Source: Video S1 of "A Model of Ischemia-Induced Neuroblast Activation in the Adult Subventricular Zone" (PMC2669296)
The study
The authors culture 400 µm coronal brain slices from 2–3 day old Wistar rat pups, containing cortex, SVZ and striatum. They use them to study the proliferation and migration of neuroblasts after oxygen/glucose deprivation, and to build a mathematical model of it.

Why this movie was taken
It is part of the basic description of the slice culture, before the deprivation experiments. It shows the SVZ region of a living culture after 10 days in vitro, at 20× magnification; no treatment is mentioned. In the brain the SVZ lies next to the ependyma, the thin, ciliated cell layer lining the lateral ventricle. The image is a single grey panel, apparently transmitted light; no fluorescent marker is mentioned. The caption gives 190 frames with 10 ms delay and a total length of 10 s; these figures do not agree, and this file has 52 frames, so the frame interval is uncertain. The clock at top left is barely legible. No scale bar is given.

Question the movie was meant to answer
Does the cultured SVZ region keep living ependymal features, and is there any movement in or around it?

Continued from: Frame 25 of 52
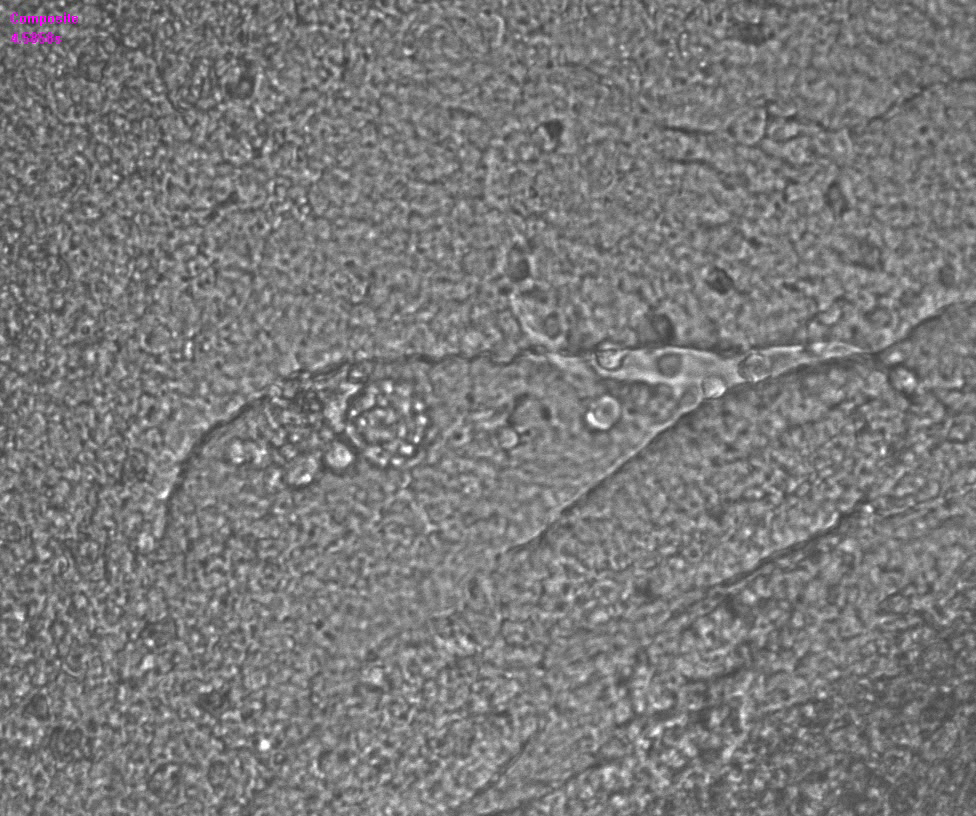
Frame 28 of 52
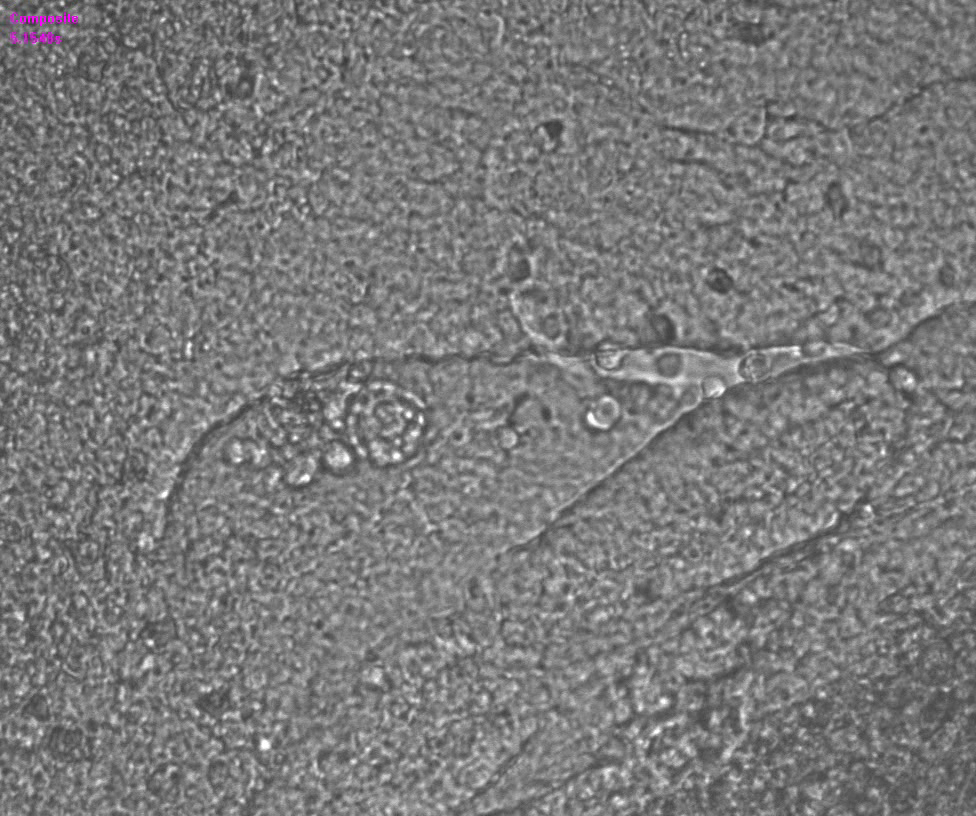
The droplet-filled body turns about another 160 degrees over 0.6 s, passing its fourth revolution. The smooth, drawn-out arc now on the upper free side is the same flat side that lay at the lower margin roughly 0.8 s ago; it has been hidden against the neighbouring cells and has come round again. Its move from margin to margin therefore follows the spin, and the pocket-wall reading can be dropped. The apparent tightening and scattering of the droplets is likewise one fixed pattern seen at different angles.

The bright neighbouring cells keep their places and sharpness, so refocusing is not involved. Ciliary beating remains the likely drive, although no cilium is resolved. The larger bodies in the cleft do not travel, and the round body at its narrow end goes on changing internally, so there is local agitation there but still no sign of bulk flow.

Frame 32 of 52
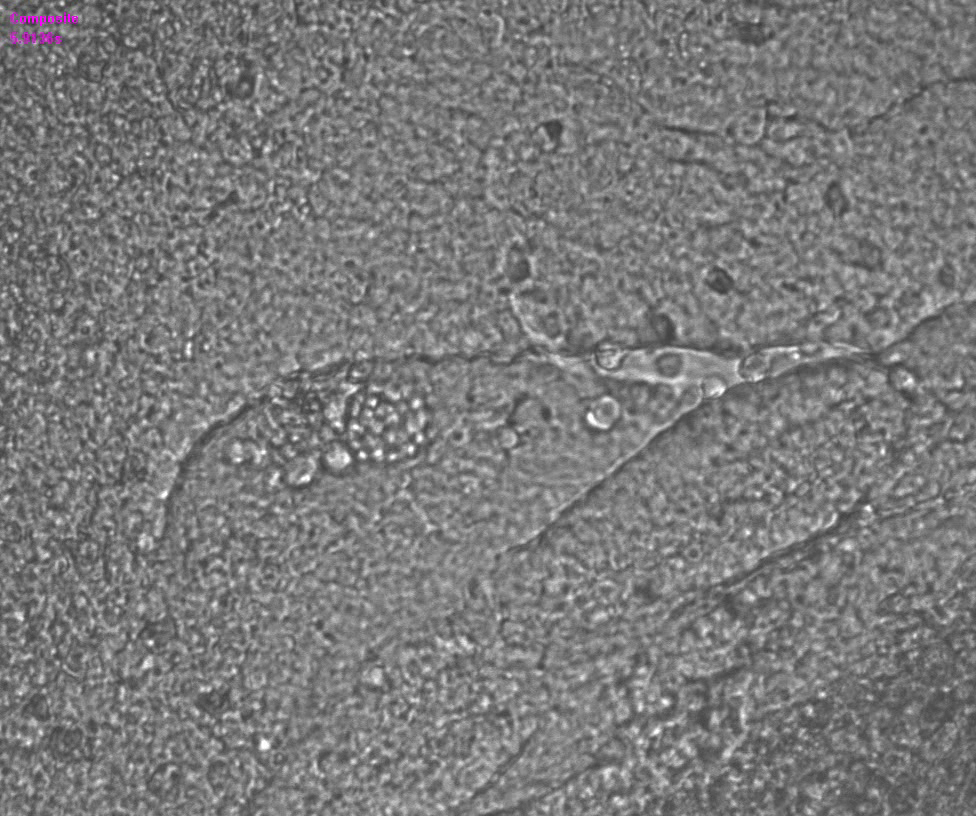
The droplet-filled body turns about 255 degrees over 0.8 s, and one revolution can now be timed directly: its pose, with the smooth side along the lower margin, repeats the view of six frames earlier, giving about 1.1 s per turn. The flat side first faces outward as a straight, bead-lined edge, then sweeps along the lower margin as a smooth curve, and finally disappears against the neighbouring cells. The coming and going of that curve is thus the passing of one lasting side of a rigid cluster.

Ciliary beating remains the likely, unresolved drive, and the bright neighbours still do not move. The round body at the narrow end of the cleft changes texture in every frame without shifting. The small bright particle next to it hops back and forth by up to about half a cell width. Local stirring, perhaps by cilia on the cleft walls, would explain both; Brownian motion could move a particle this small, and neither shows net flow.

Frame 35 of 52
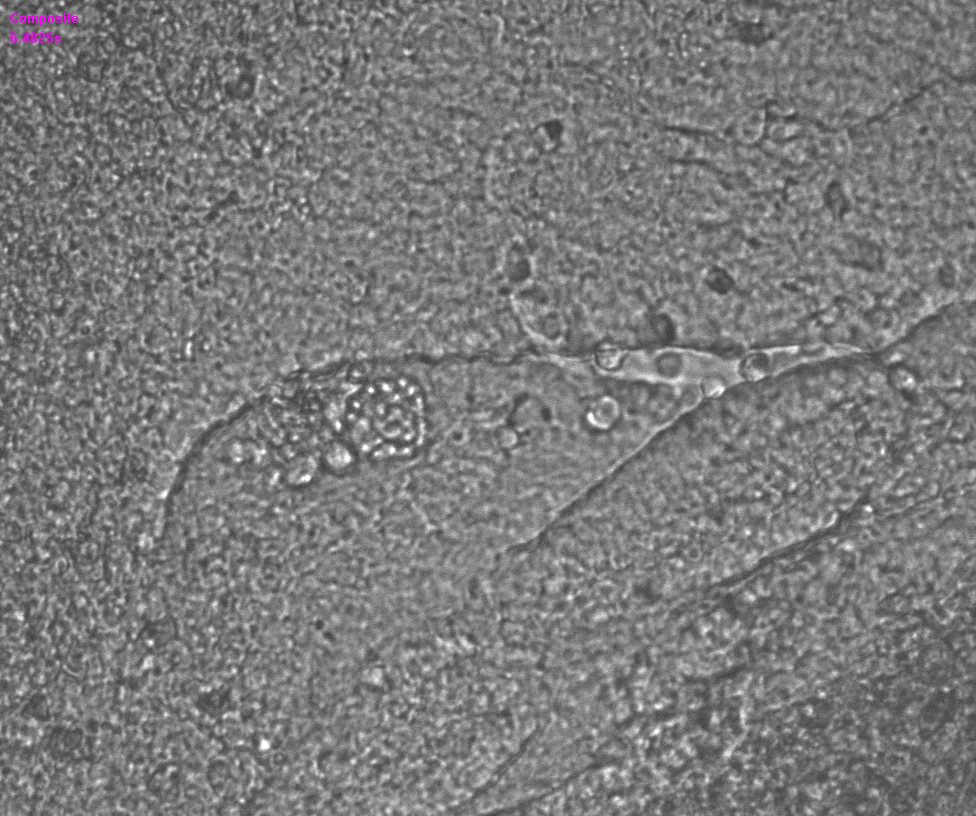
The droplet-filled body turns about another 165 degrees over 0.6 s and repeats, step by step, the views of the previous revolution. It looks rounder while its flat side is against the neighbours; that side then appears as an arc along the upper free edge, and by the current frame it faces straight outward, so the profile is almost square with two corners. The repetition of both outline and droplet pattern about six frames apart shows a stiff cluster going round at a fairly steady rate, with no need for a soft or changing membrane.

The round body at the narrow end of the cleft also changes in successive frames: a dark area in its upper part and a bright area below it grow and shrink, without the body travelling. The other large cleft bodies keep their appearance, so refocusing is unlikely. It is probably rocking, or its contents are being stirred, perhaps by unseen ependymal cilia on the cleft edge. That makes a second site of local movement, but still not flow along the cleft.

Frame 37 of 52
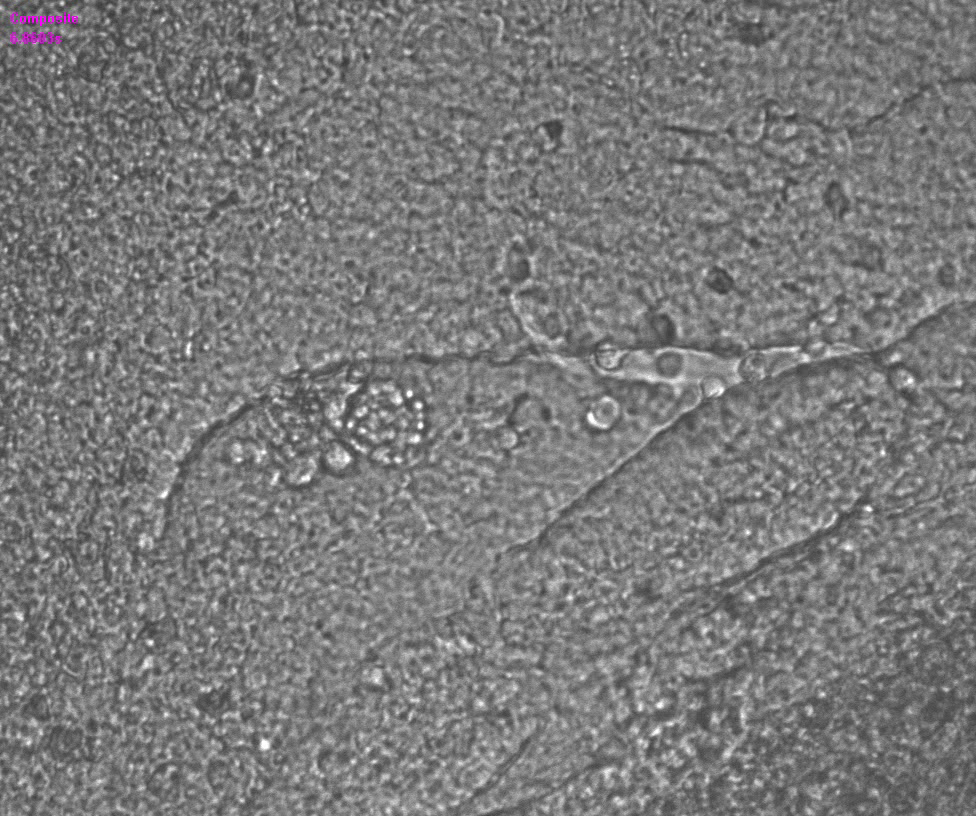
The droplet-filled body turns about 120 degrees in 0.4 s, and its squared profile is lost simply because the flat side moves on. That side swings to the lower free margin, where it looks drawn out, and then to the underside. By the current frame a rounder part of the rim, with distinct beads, has taken its place on the free side. The nearly continuous border was therefore one lasting side of the rotating cluster; it was not beads blurred by movement.

At the narrow end of the cleft, the round body keeps its place while its internal texture fades and returns, and the small bright particle beside it is again displaced for a frame. These repeats strengthen the case for local stirring, probably by unseen ependymal cilia, though random motion of small contents is not excluded. The cleft's central body keeps its look and position, and the bright cells beside the spinning body do not move. There is no visible flow along the cleft.

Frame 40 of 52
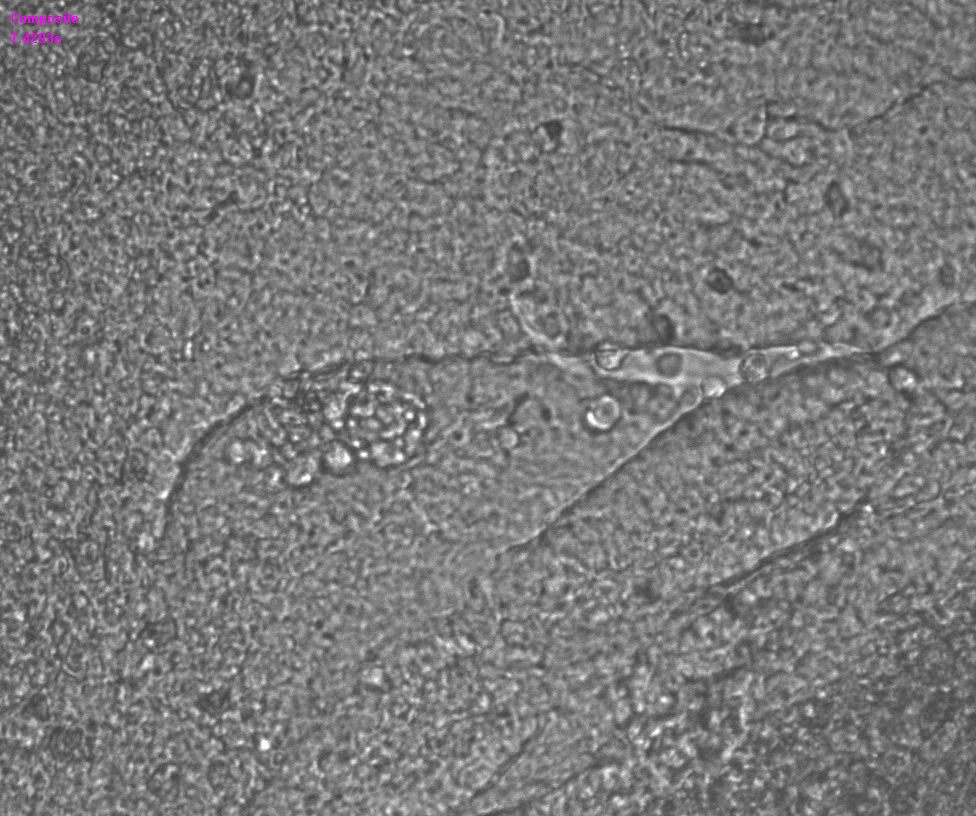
The droplet-filled body turns about 175 degrees over another 0.6 s, speeding up toward the end to about one revolution per second. Its flat side passes behind, against the neighbouring cells, and reappears along the upper free edge, giving a view close to those of the two previous turns. The short curved streaks now seen along the rim and in the inner loop largely recur whenever the cluster stands in this pose, so most belong to its structure. The pattern is a little less sharp than before, and a slight smear at this higher speed, or a small tilt, may add to them.

The neighbouring cells stay sharp, so defocus of the whole field is unlikely. Uneven ciliary beating would account for the changing speed.

The round body at the narrow end of the cleft again changes texture without shifting. No cilium is resolved, and the larger cleft bodies show no flow.

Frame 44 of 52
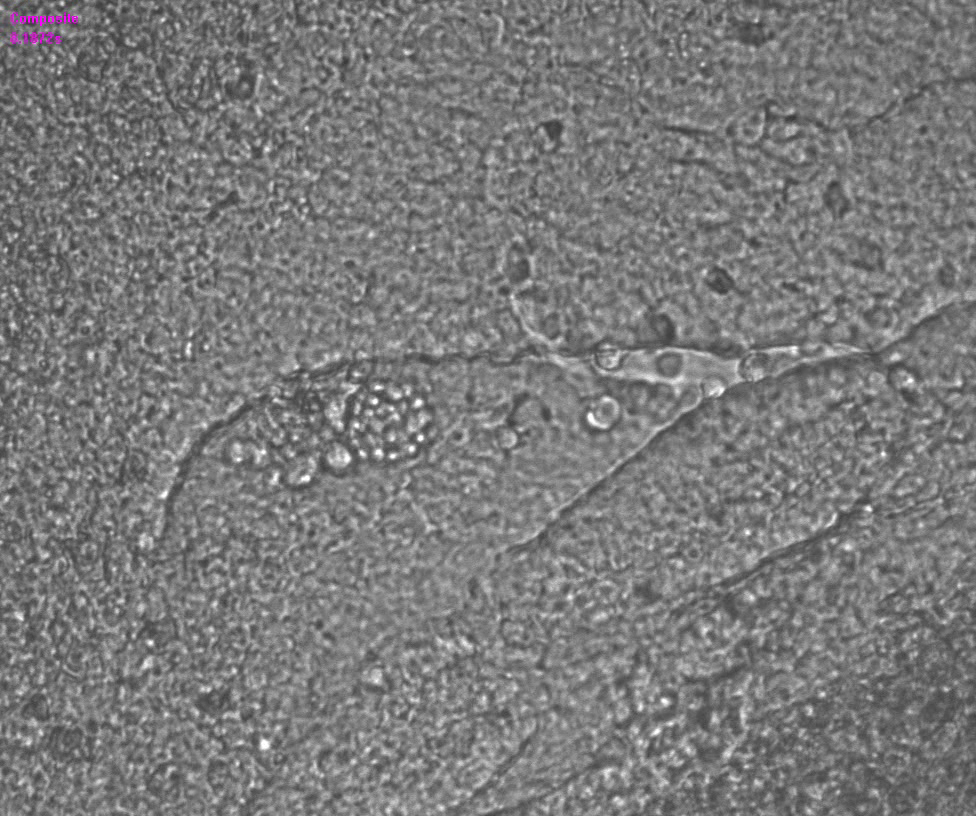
The droplet-filled body turns about 260 degrees over 0.8 s and completes its seventh revolution. It starts this stretch fast, at more than one turn per second, and eases to about three quarters of that. Its flat side faces outward as a bead-lined edge, sweeps along the lower margin as a drawn-out line, and then moves round to the neighbouring cells. The streaks of a moment ago give way to compact beads because another part of the same rim is in view.

The current, fairly even spread of beads repeats views seen one and two revolutions after similar intervals earlier in the clip. The beads are thus held in fixed places, as vacuoles, lipid droplets or blebs in the cells of a rigid cluster would be; freely whirling particles could not return to the same arrangement.

Ciliary beating remains the likely, unresolved drive. The bright neighbours do not move, and the body at the narrow end of the cleft changes texture without travelling, so there is still no sign of flow there.

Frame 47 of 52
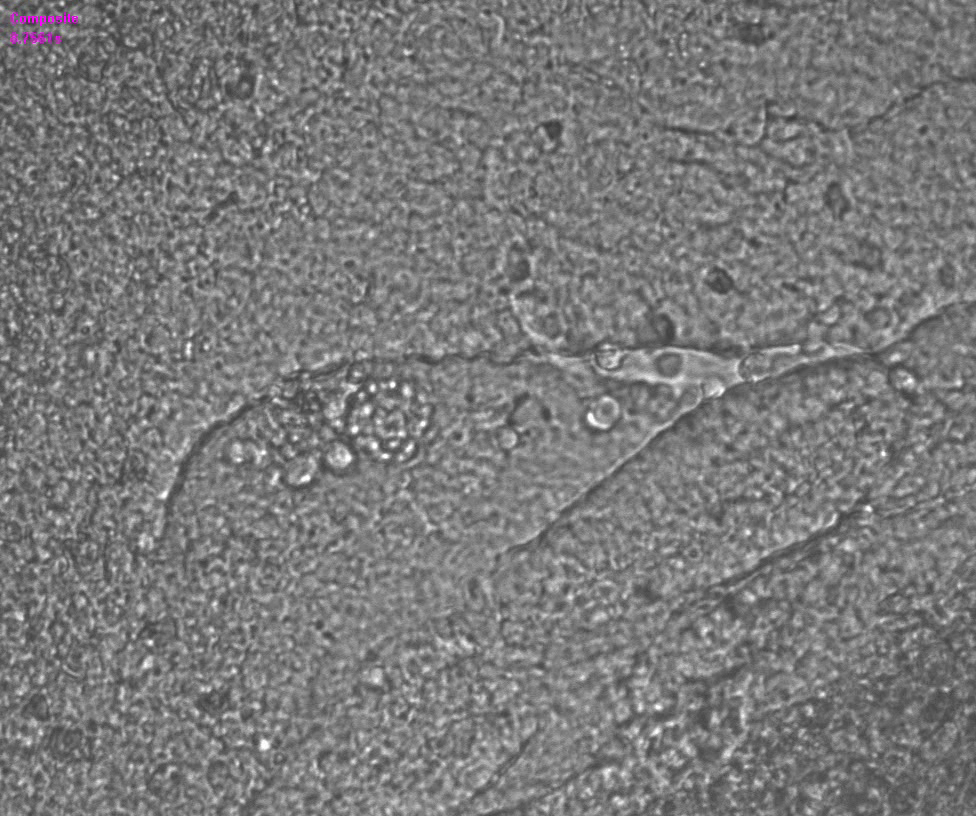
The droplet-filled body turns about 200 degrees over another 0.6 s, and its bead pattern goes round unchanged. The straight, drawn-out segment on the upper free edge is the flat side returning from the neighbouring cells. By the current frame that side has moved past the free edge, leaving a compact inner group of beads inside a beaded rim, as in earlier turns. The beads are neither breaking up nor sorting; the fixed arrangement only looks more or less even depending on its orientation.

The bright neighbours and larger cleft bodies keep their places. The spin has now lasted for more than seven turns without running down, which requires a continuous supply of energy against the drag of the fluid. That supports a living motor, probably ependymal cilia, although none is resolved.

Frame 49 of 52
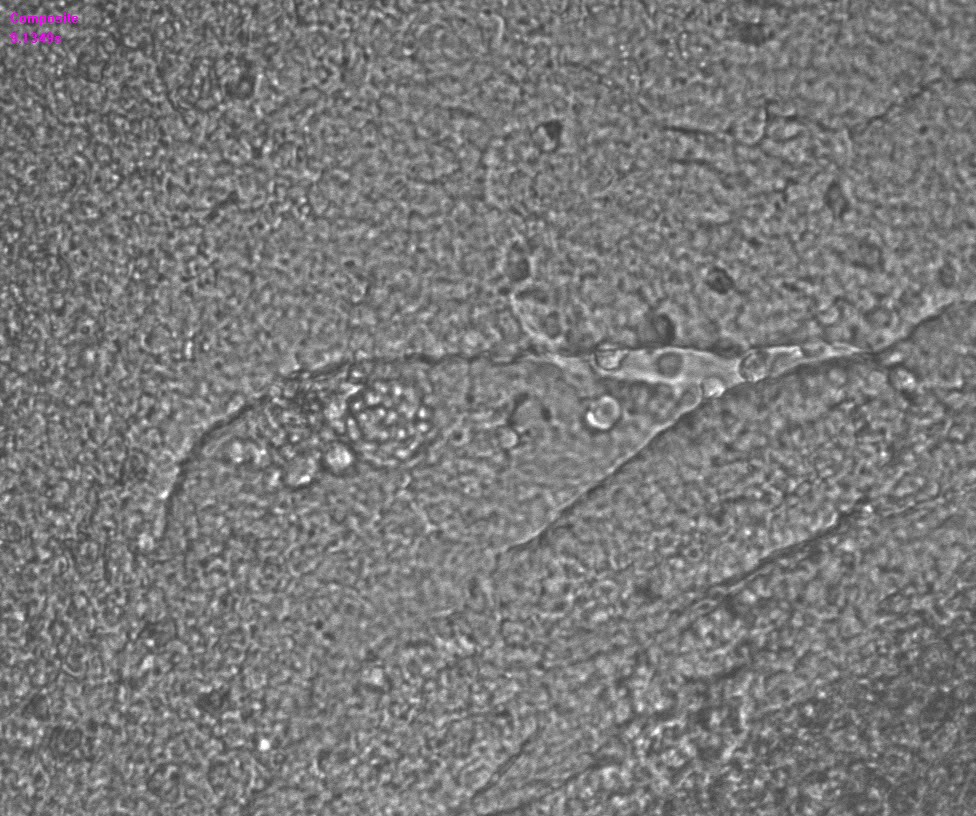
The droplet-filled body turns about 120 degrees over 0.4 s, first quickly and then more slowly. The smooth lines now tracing its lower margin appear as the flat side moves underneath. The same view occurred earlier in the clip with the body in this orientation, so the lines are part of the cluster, probably cell edges or membrane on a side with few droplets. Streaking would not return with orientation, and a pocket wall would not travel with the beads.

The squared free side one frame earlier shows that the body has other, shorter straight stretches besides the main flat side, as expected of a lumpy group of cells.

The bright neighbours stay put. The round body at the narrow end of the cleft again changes internal texture without travelling. Ependymal cilia remain the likely drive, with no sign of flow along the cleft.

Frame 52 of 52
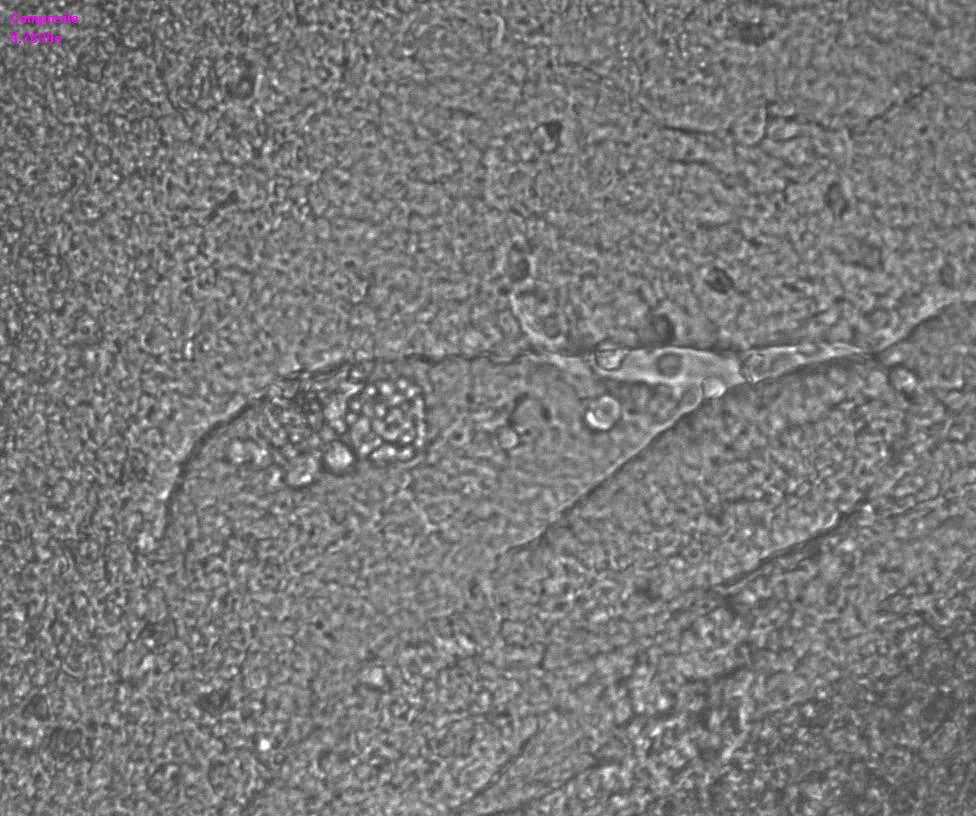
The droplet-filled body is still spinning as the clip ends, turning about 205 degrees in the last 0.6 s. It has made about eight and a half turns in 9.7 s, or roughly 1.15 s per turn. Its profile goes from round to squared as the corner and then the main flat side swing to face outward, repeating the pose of several earlier turns. Outline and droplet pattern have kept their form throughout, so this is a lumpy, stiff cluster rotating in place about an axis near the line of sight, and neither a soft body being dented nor a pocket of stirred droplets.

Its bright neighbours and the larger cleft bodies do not travel. The cultured tissue thus shows persistent, probably ATP-powered rotation, best explained by surviving ependymal cilia. The flicker in the strip just below the lower cleft border has also persisted, as beating cilia would make it, but single cilia, flow along the cleft and neuroblast migration were not seen.

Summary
In the neonatal brain, SVZ progenitors produce neuroblasts beneath an ependyma whose dynein-driven cilia move cerebrospinal fluid. After 10 days in vitro, this slice keeps smooth borders around a clear cleft, probably a ventricular remnant. Under the curved border, a lumpy body packed with refractile droplets spins in place from 0 to 9.7 s by the movie's clock, at 0.19 s per frame. It turns clockwise as one stiff piece, on average 60 degrees per frame, about eight and a half turns at roughly 1.15 s each; the rate varies from about 0.5 to 1.2 turns per second. Its droplets keep fixed places, and its profile alternates between round and squared only because two flat sides and a corner are carried round. Neighbouring cells are not dragged along. Beating ependymal cilia, on the cluster or around it, are the likeliest motor. At the narrow end of the cleft, a round body changes texture in place, most clearly after about 3 s, and a small particle hops by up to half a cell width. No cell visibly migrates.

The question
The movie shows movement clearly and gives good indirect evidence of living ependyma. The spin is sustained and rigid: frames 2, 27 and 33, and frames 16 and 36, show nearly the same view, one or more whole turns apart. Ciliated airway spheroids spin about their own axis in the same way (PMC5364668). A strip of tissue just below the lower cleft border also flickers about twice as strongly as deeper tissue, and part of it alternates rhythmically between frames, as undersampled ciliary beating would. Rat ependymal cilia beat at about 28 to 36 Hz (PMC3555703), so five frames per second cannot follow them, no single cilium is resolved and no marker identifies cells. The larger cleft bodies do not travel, so bulk flow is not shown, although attached bodies would not report it. Mouse SVZ neuroblasts move at about 80 µm per hour (PMC2780296), some 0.2 µm in this clip, so migration is not tested.

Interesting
1. The clockwise sense and rate are the slowest reading of sparse frames; extra whole turns, or the opposite sense, could hide between them. The beads are no more smeared at the rim than near the centre, which favours the slow reading unless exposures were only a few milliseconds. Confidence is moderate. Imaging at 200 frames per second would settle it.

2. The cluster spins about a nearly fixed axis without travelling. It may be a detached ball of ciliated cells in a fluid pocket, or a ball turned by ciliated walls. Confidence in rigid rotation is high, in the cell type low. Acetylated tubulin and FoxJ1 staining of the same site would test identity; a dynein inhibitor would test the motor.

3. The restless body and hopping particle at the narrow end of the cleft, and bright granules shifting inside two small round bodies deeper in the tissue, may be stirred by cilia, but Brownian motion inside vacuoles or fluid gaps could also move such small contents. Confidence is low. Tracer beads and fast imaging would reveal any directed flow.

